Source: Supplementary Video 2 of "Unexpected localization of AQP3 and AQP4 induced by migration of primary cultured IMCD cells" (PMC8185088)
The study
The authors grow primary inner medullary collecting duct (IMCD) cells from the kidneys of female Wistar rats at 300 or 600 mosmol/kg, scratch the cell layer, and ask how osmolality and the water channels AQP2, AQP3 and AQP4 relate to cell movement.

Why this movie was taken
It is one of four movies of the scratch wound assay. Cells on collagen type IV were kept at least 5 days at 300 or 600 mosmol/kg, scratched with a 20 µl pipette tip, washed, and put in HEPES-buffered medium without serum substitute, at the same osmolality or switched to the other one. The caption does not say which of the four conditions this is. Single panel of unlabelled cells in transmitted light, with no fluorescent marker; the scratch runs parallel to the upper and lower image borders, with a cell layer on each side. The paper does not identify the bright round bodies. One image every 5 min for 15 h; no clock or scale bar.

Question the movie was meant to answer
What do the cells and the two wound borders do over 15 h after scratching in the given medium, and how fast?

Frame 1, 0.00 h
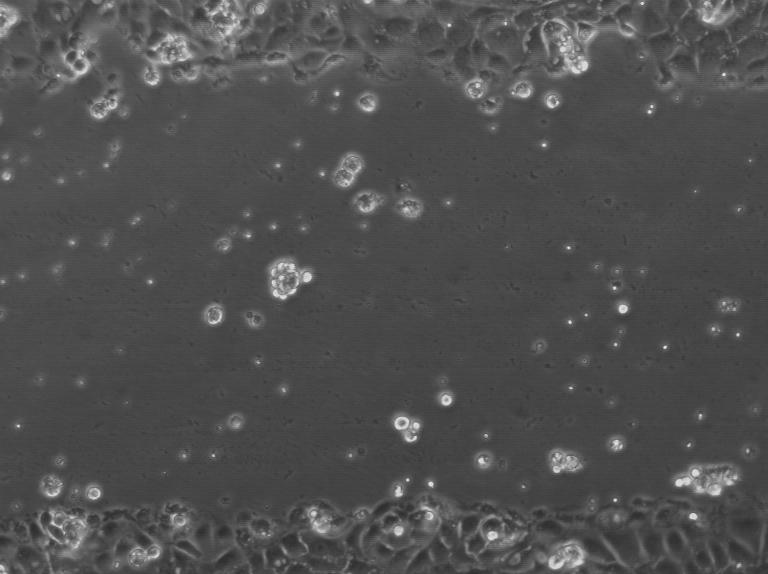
The inner medullary collecting duct epithelium has just lost a strip of cells, leaving two layers facing each other across open substrate. In the kidney, these cells line the final stretch of the collecting duct, where surrounding osmolality is high and changes with water balance. Vasopressin brings AQP2 to their apical membrane, and water leaves through basolateral AQP3 and AQP4. Here they grow on collagen IV, a basement membrane protein they can grip through integrins.

Scratching removes neighbour contact on one side. In other epithelia, border cells then extend actin-driven lamellipodia and pull followers along through cell junctions. The experiment asks how osmolality and aquaporins affect this movement; water entry at the leading edge is one proposed link, and AQP2 binding to integrins another. This movie's osmotic condition is not given, and without serum substitute, division will probably contribute little.

At this moment, the epithelium has not visibly begun to close the wound. Closely packed, polygonal cells persist on both sides, their borders are uneven, and I see no broad lamellipodia entering the gap. Some cells along the lower border look thick and rounded, perhaps lifted or injured by the tip. The round, refractile bodies and granular clusters in the gap are probably detached or dying cells and fragments, though they are unidentified.

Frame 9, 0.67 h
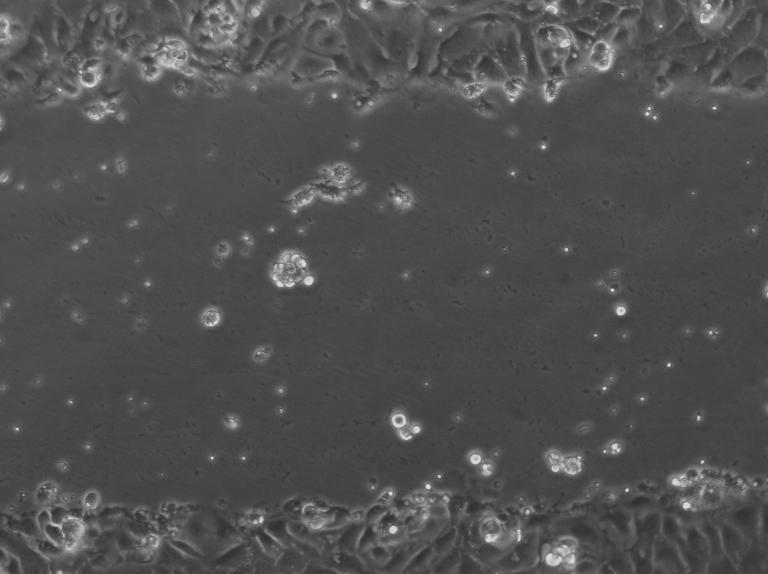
Some dislodged cells in the wound are now gripping the substrate and spreading, which corrects my earlier suggestion that the round bodies are probably detached or dying cells: at least some are alive. The pair of round cells nearest the upper layer and one neighbour come together by 0.25 h, then flatten into an irregular, elongated group with ruffled edges. A body just off the upper border also becomes flat and spiky. Integrin binding to collagen IV, followed by actin-driven protrusion, probably drives this. The beaded cluster stays compact and others stay round, so they may be damaged or poorly attached.

Both epithelial borders are already advancing, and the gap has lost about 4–5% of its width. Upper-layer cells look flatter and fill a notch, and round bodies beside that edge now touch it, some drawn out. The lower border has moved forward by up to half a cell width or so along its middle and one side, and the clump at one end has flattened against it. So prompt a start fits border cells flattening as crowding beside them is released, probably joined by early protrusion; the two cannot be separated here.

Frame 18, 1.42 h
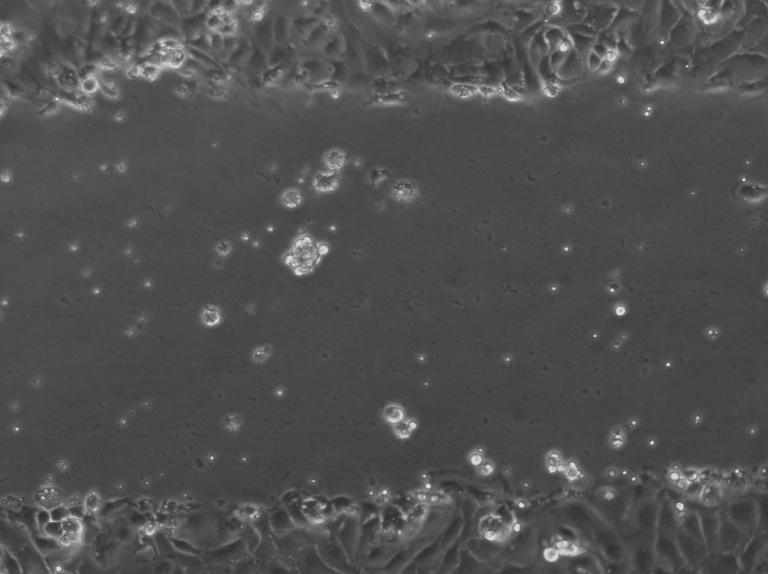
The loose cells in the wound are remaking and losing their grip within minutes, so the spreading I described earlier was not stable attachment. The elongated group near the upper layer retracts: one cell rounds up and separates by about 0.92 h, and the other two are compact by 1.42 h. Actomyosin contraction pulling in weakly anchored edges is the likely cause, although stress or injury could also do this.

The beaded cluster is more active than I suggested: it shifts toward these cells, turns and becomes angular, while a round neighbour stays put, which argues against simple drift. A flattened, elongated cell also enters the gap from outside the view after about 1 h, probably crawling.

The lower sheet is gaining most now. Along its middle and one side it has moved forward by roughly half to one cell width since scratching, with a thin rim protruding in places. The upper border gains little in this interval, but it regains stray cells: the spiky body beside it meets the border by about 1.2 h, partly by drawing back and partly because the sheet has come to it, and rounded edge cells flatten along it. The gap has narrowed by about 6–8% in total.

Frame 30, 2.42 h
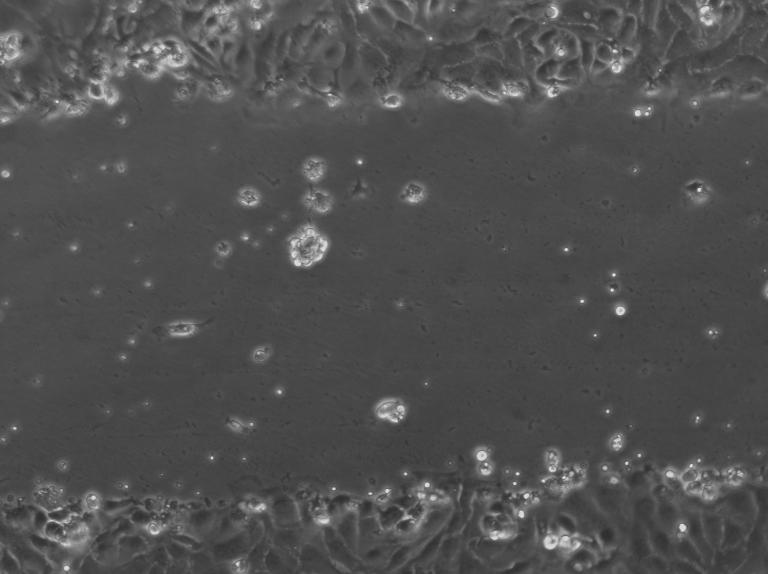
Isolated cells in the wound are gaining traction while the epithelial sheets keep creeping forward. One loose cell, round until about 2.1 h, elongates by 2.25 h and has a thin process at each end by 2.42 h, having shifted along the wound. That corrects my suggestion that cells staying round may be damaged: this one was slow to polarise. Actin-driven protrusion at both ends, held by new integrin adhesions, would explain the change. The cell that entered from outside the view keeps moving inward, while nearby small bodies stay put, so this is crawling rather than flow.

The group near the upper layer disperses: one cell moves away and another approaches the beaded cluster. The cluster rounds up without spreading, so cohesion between its cells probably outweighs substrate grip. Near the lower layer, a pair compacts into one mass by 2.42 h, probably through cell adhesion; fusion cannot be judged.

Both borders advance by a fraction of a cell width, and a faint, flat veil spreads ahead of part of the lower one, probably a lamellipodium. The gap has now narrowed by about 8–11%, or 3–4% of its starting width per hour, steady but slow.

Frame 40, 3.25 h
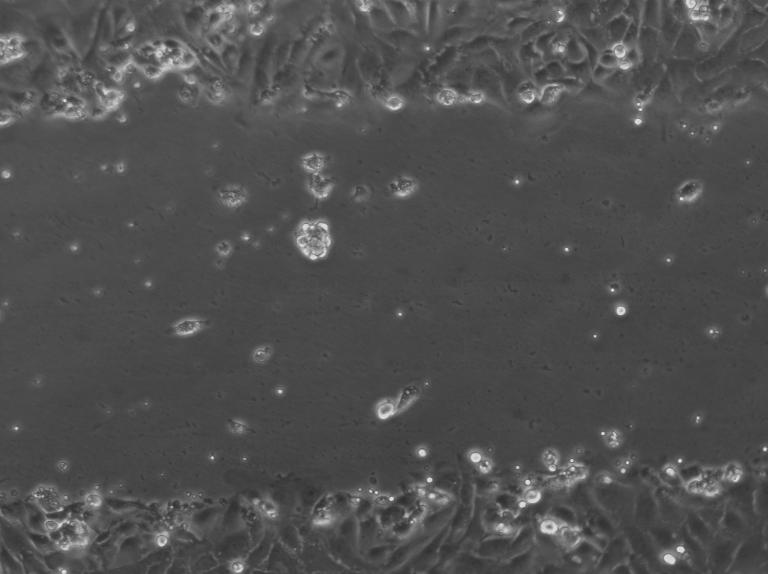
Loose cells are re-spreading while the wound margins continue their slow advance. The pair near the lower layer lengthens and sheds a small round body by about 3.0 h. Two outlines then become distinct, one cell staying round while its partner stretches into a tapered spindle still touching it. This corrects my earlier "one mass": the two had only adhered, not fused. Actin-driven protrusion with new integrin adhesion probably pulls the partner out. The shed body could be a bleb, an injured fragment or attached debris.

The spindle cell nearer the middle of the wound crawls slightly one way until about 2.7 h, then reverses and shortens, so its two ends probably compete without one becoming a stable front. Near the upper layer, several round cells flatten and shift, whereas the beaded cluster stays compact.

Along the middle of the lower border, the veil grows by 2.9 h into a broad, thin fan in front of the cell bodies, which supports reading it as a lamellipodium, although the cell bodies behind have hardly moved yet. The upper border gains about as much as before, most at its sparser end. Several of its edge cells remain rounded.

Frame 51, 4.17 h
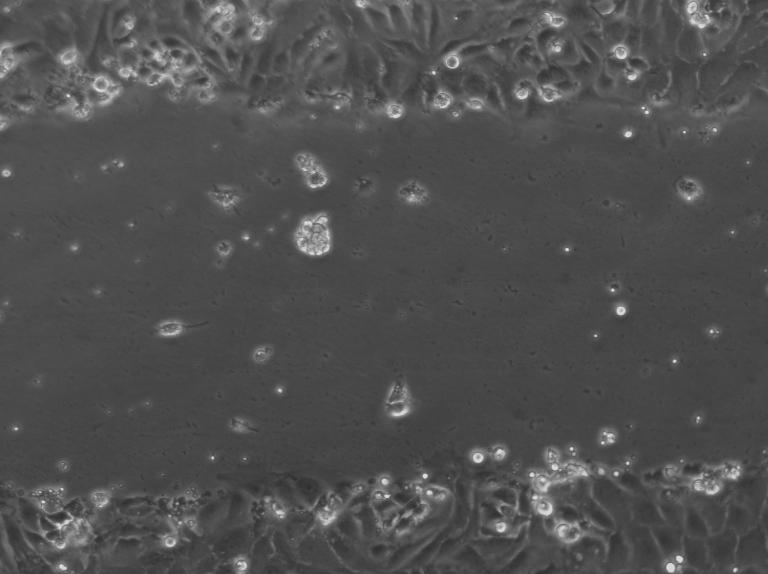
The loose cells are cycling between protrusion and contraction, and one has now acquired a clear front and rear. The spindle cell nearer the middle of the wound stays nearly in place until about 3.7 h, then creeps along the wound and leaves a long, thin tail by 4.17 h. Its two ends no longer look evenly matched: protrusion probably leads on one side while old adhesions hold the rear.

In the pair near the lower layer, the spindle partner reaches furthest at about 3.4 h, shortens onto the round cell by 3.6 h, and the pair swings round before spreading into a wedge. Actomyosin tension probably pulls it in, while cell–cell adhesion outlasts substrate grip. Near the upper layer, two other cells join.

The middle stretches of both borders advance slightly, each by about a quarter to a third of a cell width. Thin, flat edges lead on the lower side, supporting lamellipodial traction, and the thick clump on the upper border loosens and flattens. Within the upper layer a bright spindle appears at 3.5 h and is a round cell by 3.7 h; it has not divided by 4.17 h, so mitosis, detachment or injury all remain possible.

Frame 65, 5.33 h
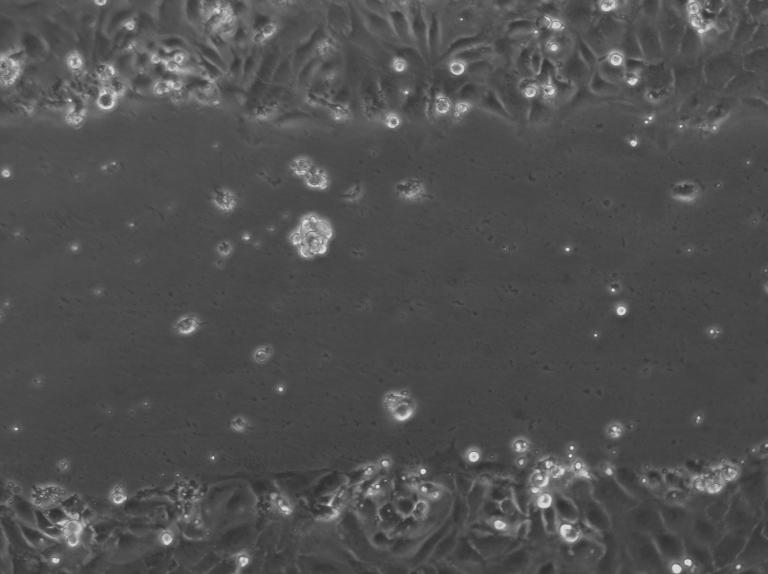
The middle of the lower epithelial sheet is now making the largest gain, moving up to about two thirds of a cell width in this interval behind a broad, thin rim, while nearby debris stays put. The lamellipodia seen there earlier have probably built enough traction to draw the cell bodies after them. The upper border also advances slightly along much of its length, with low, thin cells in front and attached round bodies carried along.

Contraction dominates in several loose cells. The pair near the lower layer loses its wedge shape by 4.75 h and is compact by 5.33 h, probably as actomyosin overcomes weak integrin grip while cell–cell adhesion holds. The spindle cell moves steadily toward its thin process, which shortens. This challenges my "tail" reading: the process was either a leading extension or an anchor that pulled the body back. The beaded cluster becomes more lobed and covers about a tenth more area, suggesting early spreading, swelling or blebbing. An isolated cell farther along the wound instead flattens.

On the upper layer, a round body travels toward the wound faster than the cells beneath, so it is probably only loosely attached. The cell that rounded up there stays round and undivided for over 1.5 h, which makes mitosis less likely.

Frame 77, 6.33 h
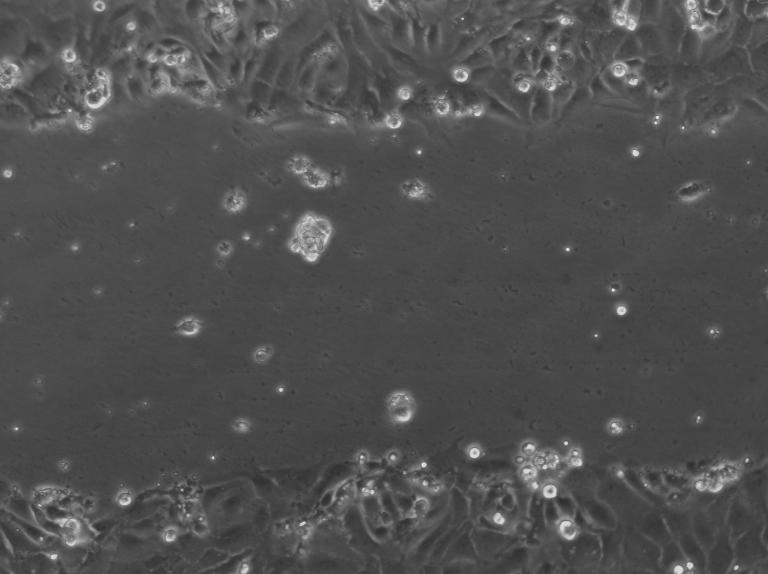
Both epithelial sheets keep creeping, and the upper one now gains at least as much as the lower. Its edge moves forward by roughly a quarter of a cell width along several stretches, continuing the previous interval's advance. The middle of the lower border lies slightly farther forward behind its thin, flat rim, and small round bodies attached to the edge have moved with it while nearby debris stays put, so lamellipodial traction there is probably sustained. The gap has narrowed by about 17–18% in all; closure remains slow and uneven.

The beaded cluster turns angular by about 5.8–6.0 h, and its cell outlines become less distinct as it covers slightly more area. It is therefore broadening while holding together, so its cells are probably flattening a little against the substrate; swelling is the alternative. On the lower border, loose round bodies also gather into a tighter clump by 5.67 h.

A thin, flat cell reaches the pair near the upper layer by about 5.8 h and stays in contact, probably through cell adhesion. The spindle cell stalls, and the pair near the lower layer stays compact, perhaps because protrusion and contraction are balanced.

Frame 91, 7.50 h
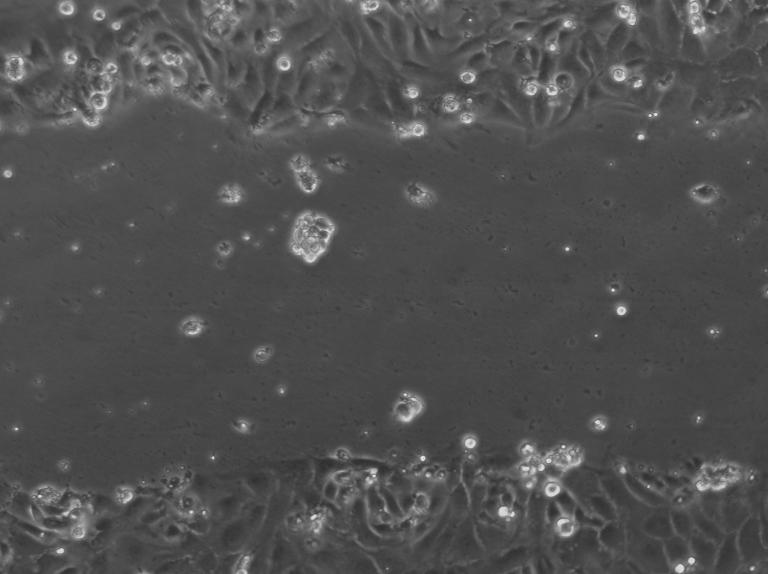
Both epithelial fronts are still creeping forward, with the cells held together as sheets. The upper border gains slightly at its middle, where a tapered cell lengthens toward the edge by 7.33 h, while the lower middle shows a thin, flat rim slightly farther out. Actin-driven protrusion coupled through cell junctions would explain this, though relaxation of crowded cells behind could contribute.

The loose cells change contacts more readily. The thin cell beside the upper pair separates by 6.75 h and ends nearer the epithelium, so the lasting contact I described was temporary. The pair near the lower layer briefly lengthens and turns, then shortens while still joined, again suggesting that cell–cell adhesion outlasts substrate grip. The beaded cluster covers about 14% more area than at 6.33 h, yet its rounded cell outlines become clearer again, which argues against fusion and fits cells spreading or swelling while still joined.

A tiny body crosses open substrate away from the upper layer until about 7.1 h while neighbouring debris stays put; a motile cell fragment is possible, but local drift cannot be excluded.

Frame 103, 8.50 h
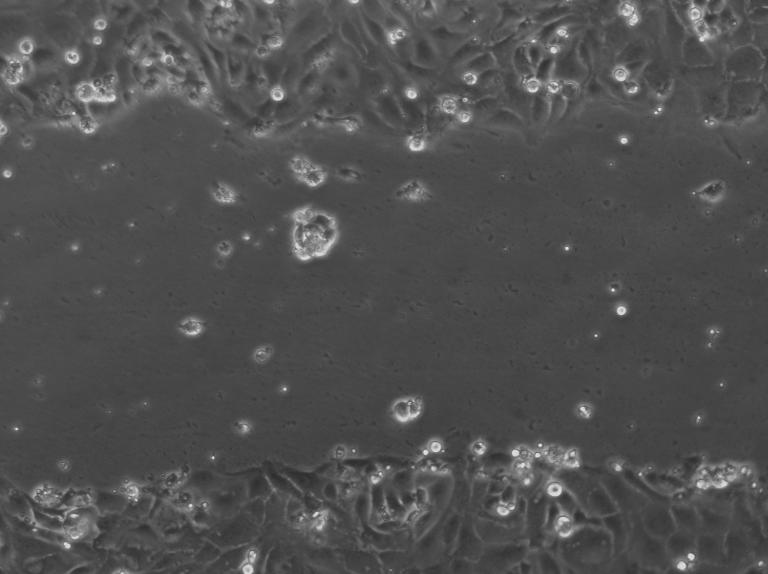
The beaded cluster is changing structure: it covers nearly a fifth more area than at 7.50 h, and by 8.0–8.5 h smooth, dark compartments lie under a continuous rim on one side, beside a lobe pushed toward the upper pair. These may be large blebs, swollen or flattened cells, or fluid-filled spaces; transmitted light cannot distinguish them.

The sheets mostly flatten and probe. On the upper border, a slender process reaches into the wound from the sparser end by about 8.33 h, while cells behind it look broader with clearer outlines. Actin-driven protrusion at the edge, with spreading behind, would explain this. The lower middle keeps a thin, flat rim but gains little.

Round bodies on the lower border are loosening: one leaves the clump by 8.0 h, while another slides along the edge. The tighter clumping I described earlier was therefore temporary. They move more than the cells beneath, so they are probably weakly held and either active or carried by the edge. In the nearby pair, two outlines become clear by 7.83 h, and the cells rock around their shared contact without separating, so adhesion persists despite changing tension. An isolated cell farther along elongates briefly, rounds up, then becomes angular again, showing continued probing without sustained migration.

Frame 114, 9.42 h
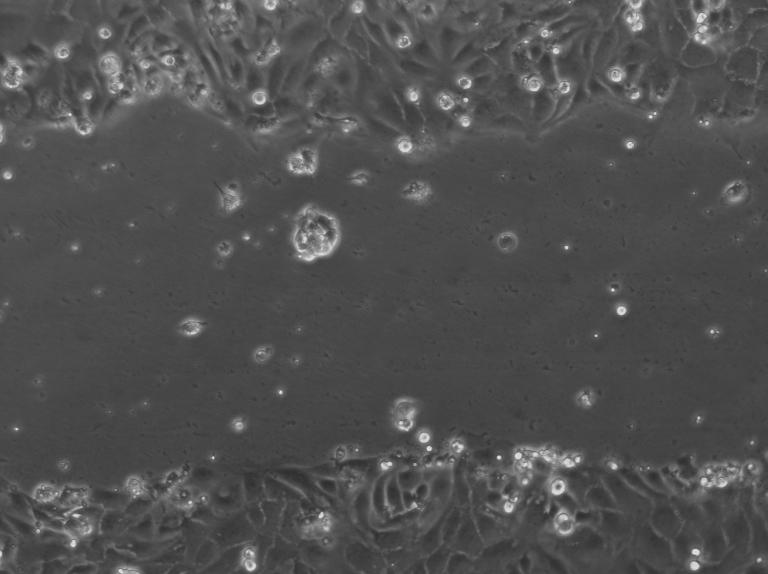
The two epithelial fronts still creep, while loosely held cells change position far faster. The upper border gains slightly along its middle, and fine, spiky protrusions appear beside its notch from about 9.0 h, probably actin-driven probing ahead of the sheet. The lower border barely advances.

On the upper layer, a clump stretches by 8.67 h, sends a round body to the notch edge by 9.0 h, then draws back into the layer by 9.42 h. It sits on the epithelium rather than leading it. A round body first appears mid-wound at 9.0 h, shifts slightly and then holds still, so it probably settled from the medium and stuck.

A cell near the upper pair extends a spiky process toward the epithelium. The isolated cell farther along moves and rounds up, probably releasing its rear. The beaded cluster becomes rounder: its lobe shrinks but remains as a small knob, and the dark compartments persist under the rim, so they are more than brief blebs. The lower pair swings round and partly flattens, approached after 9.08 h by a round body leaving the border.

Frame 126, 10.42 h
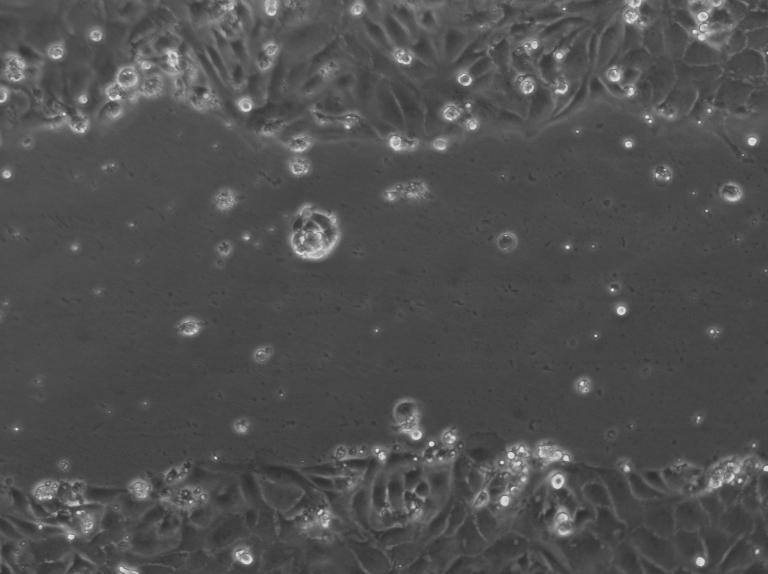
The epithelium is now regaining a loose cell from the wound, while the fronts themselves barely advance. In the pair near the upper layer, one cell stretches toward the border by 9.58 h, separates from its partner by 9.75 h, then flattens against the edge. Protrusion and fresh adhesion probably pull it across, and cell–cell contacts could hold it there. A round body on the layer slides to the edge between 9.92 and 10.25 h, again faster than the cells beneath.

Elsewhere adhesion stays reversible: two neighbouring loose cells, one of them the thin cell that left the upper pair earlier, touch by 9.92 h, part, and touch again by 10.42 h, and the spiky cell withdraws its process by 9.75 h. The round body from the lower border reaches the nearby pair, whose outer cell looks smoother and rounder.

The beaded cluster keeps its knob, while its dark compartments grow more distinct and are divided by bright ridges under the continuous rim. That lasting pattern fits joined, flattened or swollen cells, or fluid-filled spaces, better than short-lived blebs.

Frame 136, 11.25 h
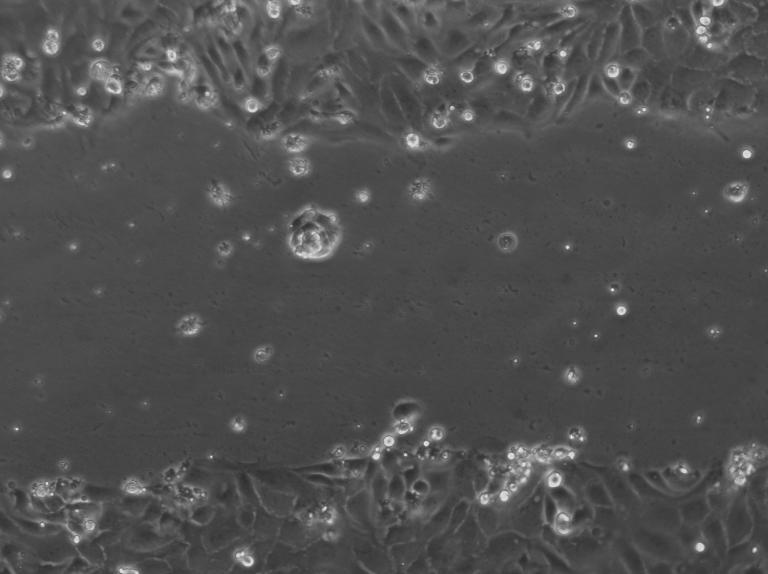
Loose cells still outpace the nearly stationary epithelial fronts. A round, granular cell has just left the sparser end of the upper layer at 10.42 h, covers about two cell widths per 5 min, pauses among small bodies from about 10.67 to 11.00 h, then crosses at similar speed to the lower border by 11.25 h. Its bright granules make it traceable from frame to frame, and most debris stays put, so fast amoeboid crawling is possible, perhaps by a contaminating leukocyte. However, tiny specks also move toward the lower border, so rolling or local drift is equally plausible, and the motile-fragment reading at 7.50 h now looks weaker.

The two neighbouring loose cells part by 10.58 h, touch at 11.00 h and separate again, the smaller one heading toward the beaded cluster by 11.25 h; their contacts remain weak. The outer cell of the pair near the lower layer changes from a round body to a smooth, dark cap, suggesting flattening, swelling or a collapsing bleb. The beaded cluster keeps its dark compartments and continues to broaden slightly, which favours lasting spreading or swelling over reversible blebbing.

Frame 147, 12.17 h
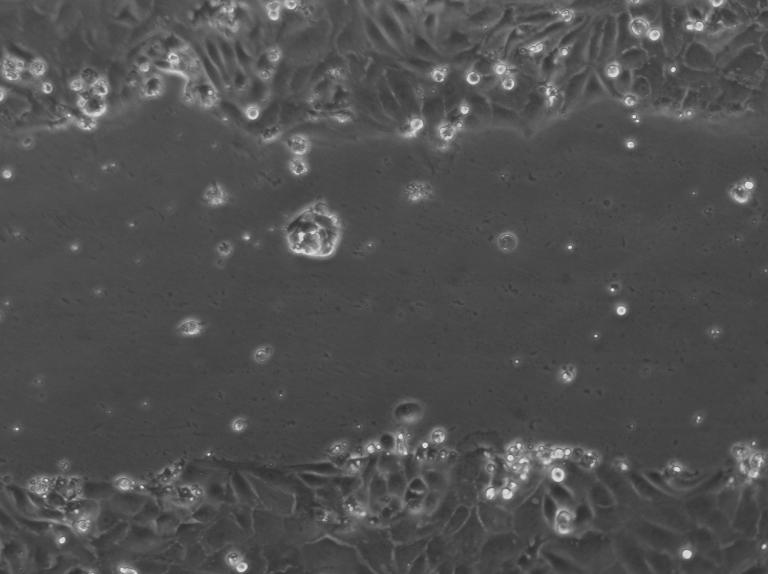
The loose cells keep exchanging contacts, while the epithelial fronts advance little if at all. In the pair near the lower layer, the inner cell stretches toward the border by 11.67 h and has parted from its neighbour by 12.17 h, ending against the border. Stronger grip there probably outcompeted their adhesion. The bright round body beside it turns grey at 11.67 h and becomes a smooth, dark dome on the border by 11.83–12.0 h. This quick loss of refractility resembles the outer cell's, which stays behind as a smooth, dark oval; both may be flattening, or swelling as they die.

On the upper layer beside the notch, round bodies slide to the edge by 11.58 h and gather into a clump without taking the sheet forward. The smaller of the two neighbouring loose cells approaches the beaded cluster by 11.42 h and stops being a separate body by 11.58 h, so it has probably joined; the cluster becomes more angular.

Farther along, a loose cell elongates and shifts until about 11.67 h, then returns and is touched by a round body. Another faint body seems to cross the wound from about 11.58 to 11.83 h; crawling and drift remain indistinguishable.

